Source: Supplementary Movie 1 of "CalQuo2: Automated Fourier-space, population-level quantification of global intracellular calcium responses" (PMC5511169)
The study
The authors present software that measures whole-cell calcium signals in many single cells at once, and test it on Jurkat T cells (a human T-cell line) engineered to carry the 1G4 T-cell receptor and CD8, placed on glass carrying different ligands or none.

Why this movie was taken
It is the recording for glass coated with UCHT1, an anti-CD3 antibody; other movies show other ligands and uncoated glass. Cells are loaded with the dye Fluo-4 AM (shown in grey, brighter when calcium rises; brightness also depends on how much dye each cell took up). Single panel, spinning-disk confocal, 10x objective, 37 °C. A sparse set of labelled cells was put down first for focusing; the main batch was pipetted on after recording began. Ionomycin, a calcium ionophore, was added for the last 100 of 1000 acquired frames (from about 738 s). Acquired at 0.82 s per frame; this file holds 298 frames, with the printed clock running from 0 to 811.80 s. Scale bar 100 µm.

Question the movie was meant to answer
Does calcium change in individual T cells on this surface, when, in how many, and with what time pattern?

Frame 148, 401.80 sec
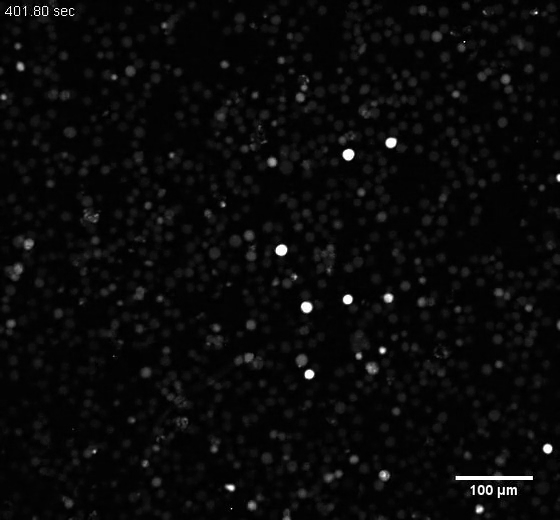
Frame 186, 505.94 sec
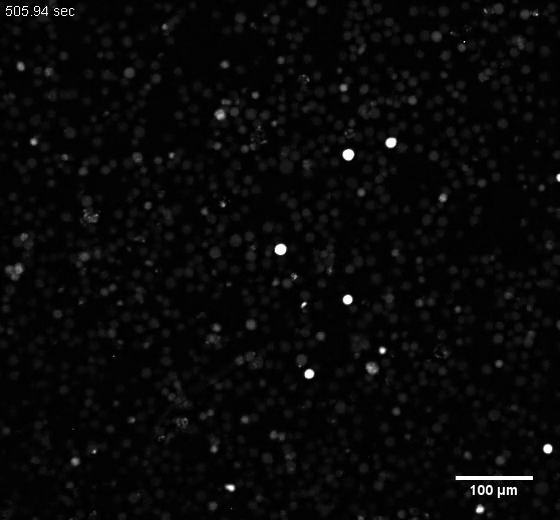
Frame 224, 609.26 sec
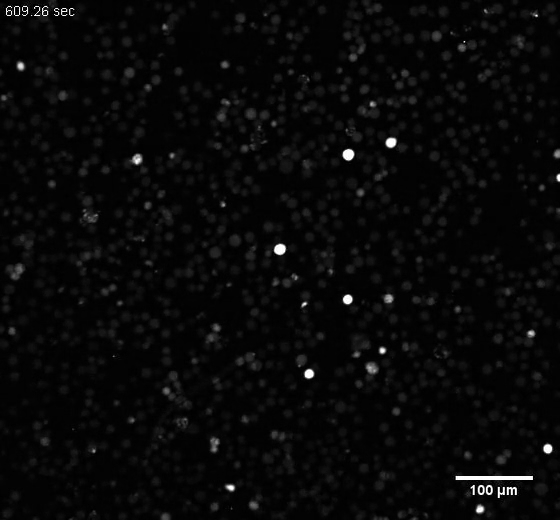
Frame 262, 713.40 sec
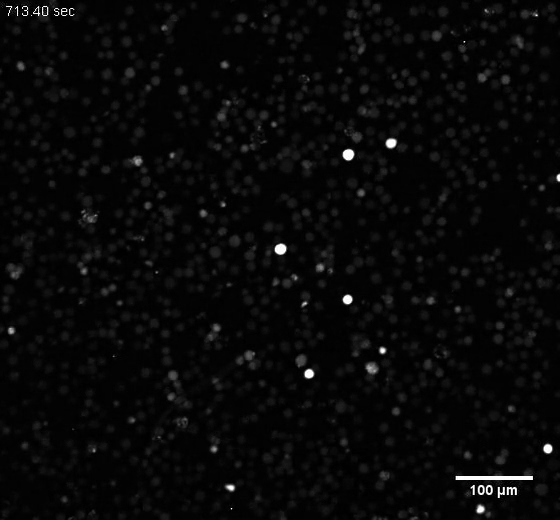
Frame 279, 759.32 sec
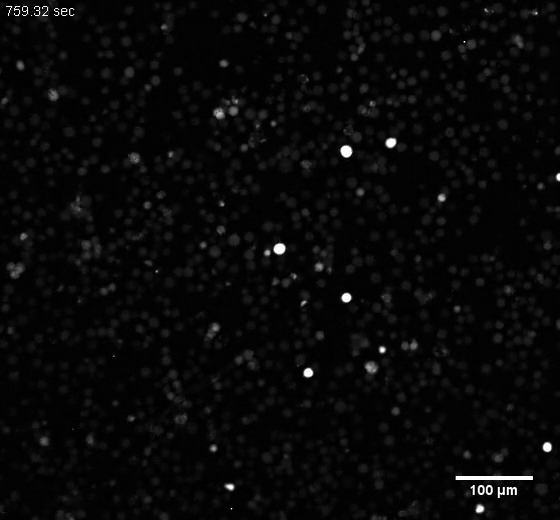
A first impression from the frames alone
Late calcium transients are rarer on activating UCHT1 than on uncoated glass. Frames here show a mostly dim population with scattered transients after about 300 s. My earlier measurements found about one third of cells rising above twice rest from 300 to 750 s here, against about two thirds on uncoated glass. An activating anti-CD3 surface would naively be expected to give more late activity. Inference: cells that gave a strong first response may become refractory through receptor internalisation, inhibitory feedback, depleted stores or Orai1 inactivation. Alternatively, firm UCHT1 adhesion may suppress contact- or motion-driven transients, or bare glass itself may stimulate cells. This is one recording of each condition, so dish-to-dish variation is a live alternative.

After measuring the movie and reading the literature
Activating coatings give fewer late calcium bursts
T cells on activating coatings mostly flash calcium early and then go quiet, while cells on the coating without a ligand keep flashing; the effect is real, the authors already plotted it with replicates, and its cause is untested here.

The test that would name the cause, adding calcium back, cannot be run on these movies, and the within-dish tests I could run mostly went against the first reader's refractoriness idea. The observation itself stands, and the authors already published it.

On UCHT1 most cells light up in one early wave and then stay dim until ionomycin. On the no-ligand coverslip there is no single large wave, and individual cells keep flashing. Between about 300 and 732 s, 192 of 790 UCHT1 cells and 354 of 535 control cells have a discrete peak. The first reader's simpler measure gives 33% and 68%. The gap survives matching on resting brightness and spacing (24.6% against 66.5%), relative and absolute thresholds, isolated cells and nine field sectors. The other ligands also lie below control: 9V 43/732, OKT3 83/578, 4D 160/638. The order among ligands depends on threshold and is not claimed.

The paper's Fig. 5d plots the oscillatory fraction over replicates, about 0.36 on UCHT1 and 0.72 on control, p <=0.01, and the text says so. This answers the worry about one dish per condition.

Why is not settled. If a strong first response exhausted a cell, UCHT1 cells that missed it should fire late more often. They do not: 25 of 123, against 167 of 667 early responders (p 0.30). On the control, early responders fire late more often, 227/297 against 127/238. If stores were spent, silent early responders should give less ionomycin signal than never-responders; on UCHT1 both are 2.88-fold, and only the control fits. Two facts keep depletion alive: the buffer has no added calcium, and the ionomycin rise is smaller on ligands (2.4-3.3-fold) than on control (5.1-fold), though dye and dish differ. The authors' EGTA experiment lowers control oscillation from about 0.5 to 0.13 by eye, without a marked significance for that pair.

I favour a ligand-driven switch: strong engagement gives early, mostly single responses, and weak triggering on the streptavidin/albumin control gives repeated spikes needing outside calcium. This is inference; 4D and UCHT1 being equal argues against a simple strength scale, and the control may itself stimulate.

What is left as new is small: late firers give a larger ionomycin rise than silent early responders in all five dishes when pooled, but in 3 of 15 brightness-matched groups the difference is not clear or absent. It may only mark healthier cells.

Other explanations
1) Cell refractoriness or store depletion after a strong first response (about 25%; lowered after). The tests I could run mostly came out against it. UCHT1 late firing: early responders 167/667 (25.0%), no early peak 25/123 (20.3%), p 0.30; no difference in any ligand dish (p 0.13-0.40). Among early responders later silent, a larger early response goes with a slightly LARGER ionomycin rise (rho 0.10-0.14 in all five; p 0.003 UCHT1, 0.001 9V, others >0.05). Silent early responders do not have a smaller rise than never-responders on UCHT1 (2.88 against 2.88, p 0.82), 9V or 4D; on OKT3 theirs is larger (2.35 against 2.15). Only the control fits (3.56 against 4.82, p 0.02). Prior total calcium also correlates positively with the ionomycin rise (rho 0.08-0.35). For: buffer has no added calcium; ionomycin rise is 2.4-3.3x on ligands, 5.1x on control (uncalibrated dye, different dishes); late firers have a larger rise than silent cells in pooled data of all five dishes, but in rest tertiles it fails in 1 of 3 control and 2 of 3 OKT3 groups. UCHT1 peak height runs in the refractory direction (35% to 19% over quartiles) but time above 2x rest runs opposite (rho +0.13).
2) The control surface itself stimulates (a likely partial cause, about 40%, not exclusive). It is not bare: biotin-BSA/BSA/streptavidin. 56% of its cells exceed 2x rest early; triggering fraction not significantly different in the paper.
3) Dish variation alone (about 5%): one dish each here; the paper's replicates give p <=0.01 for UCHT1 against control.
4) Imaging artefact (<3%): matching, sectors and thresholds keep the gap.
5) Adhesion suppressing motion-driven transients (about 5%): untestable here.

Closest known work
PMC5511169 (opened, source paper) is the nearest: same conditions and direction, with replicates; it classes whole traces as single or oscillatory rather than counting a 300-732 s window. Left as new: only the within-dish tests.
PMC10641176 (opened, passages): Jurkat with anti-CD3 antibody; says oscillations without extracellular calcium typically cease after 1-3 cycles; no comparison of coated and ligand-free surfaces in the passages.
PMC4643230 (opened, passages): first CalQuo, Jurkat on OKT3/anti-CD28 glass for about 400 s; sharp rise, slow decrease; no no-ligand late comparison seen.
PMC3893272 (opened, passages): stimulus-dependent single-cell calcium on anti-CD3 or anti-CD59 surfaces; no such late-rate comparison seen.
PMC7859345 (search abstract only): ligand-free nickel-lipid bilayers can trigger Jurkat calcium.
PMC4293621 (tried, not available; title seen in a reference list): flux oscillations and stimulus strength.

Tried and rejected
Tail of the first wave counted as late activity: lowers UCHT1 from 33% to 24%, control stays at 66%. Rest brightness, crowding, unresponsive cells, field position and threshold: gap persists. Drift, repeated frames, saturation: excluded as causes. Store depletion by the first response: was my best explanation, demoted after a check. Order among ligands: dropped, threshold dependent. Bare glass: wrong, coated with streptavidin/BSA.

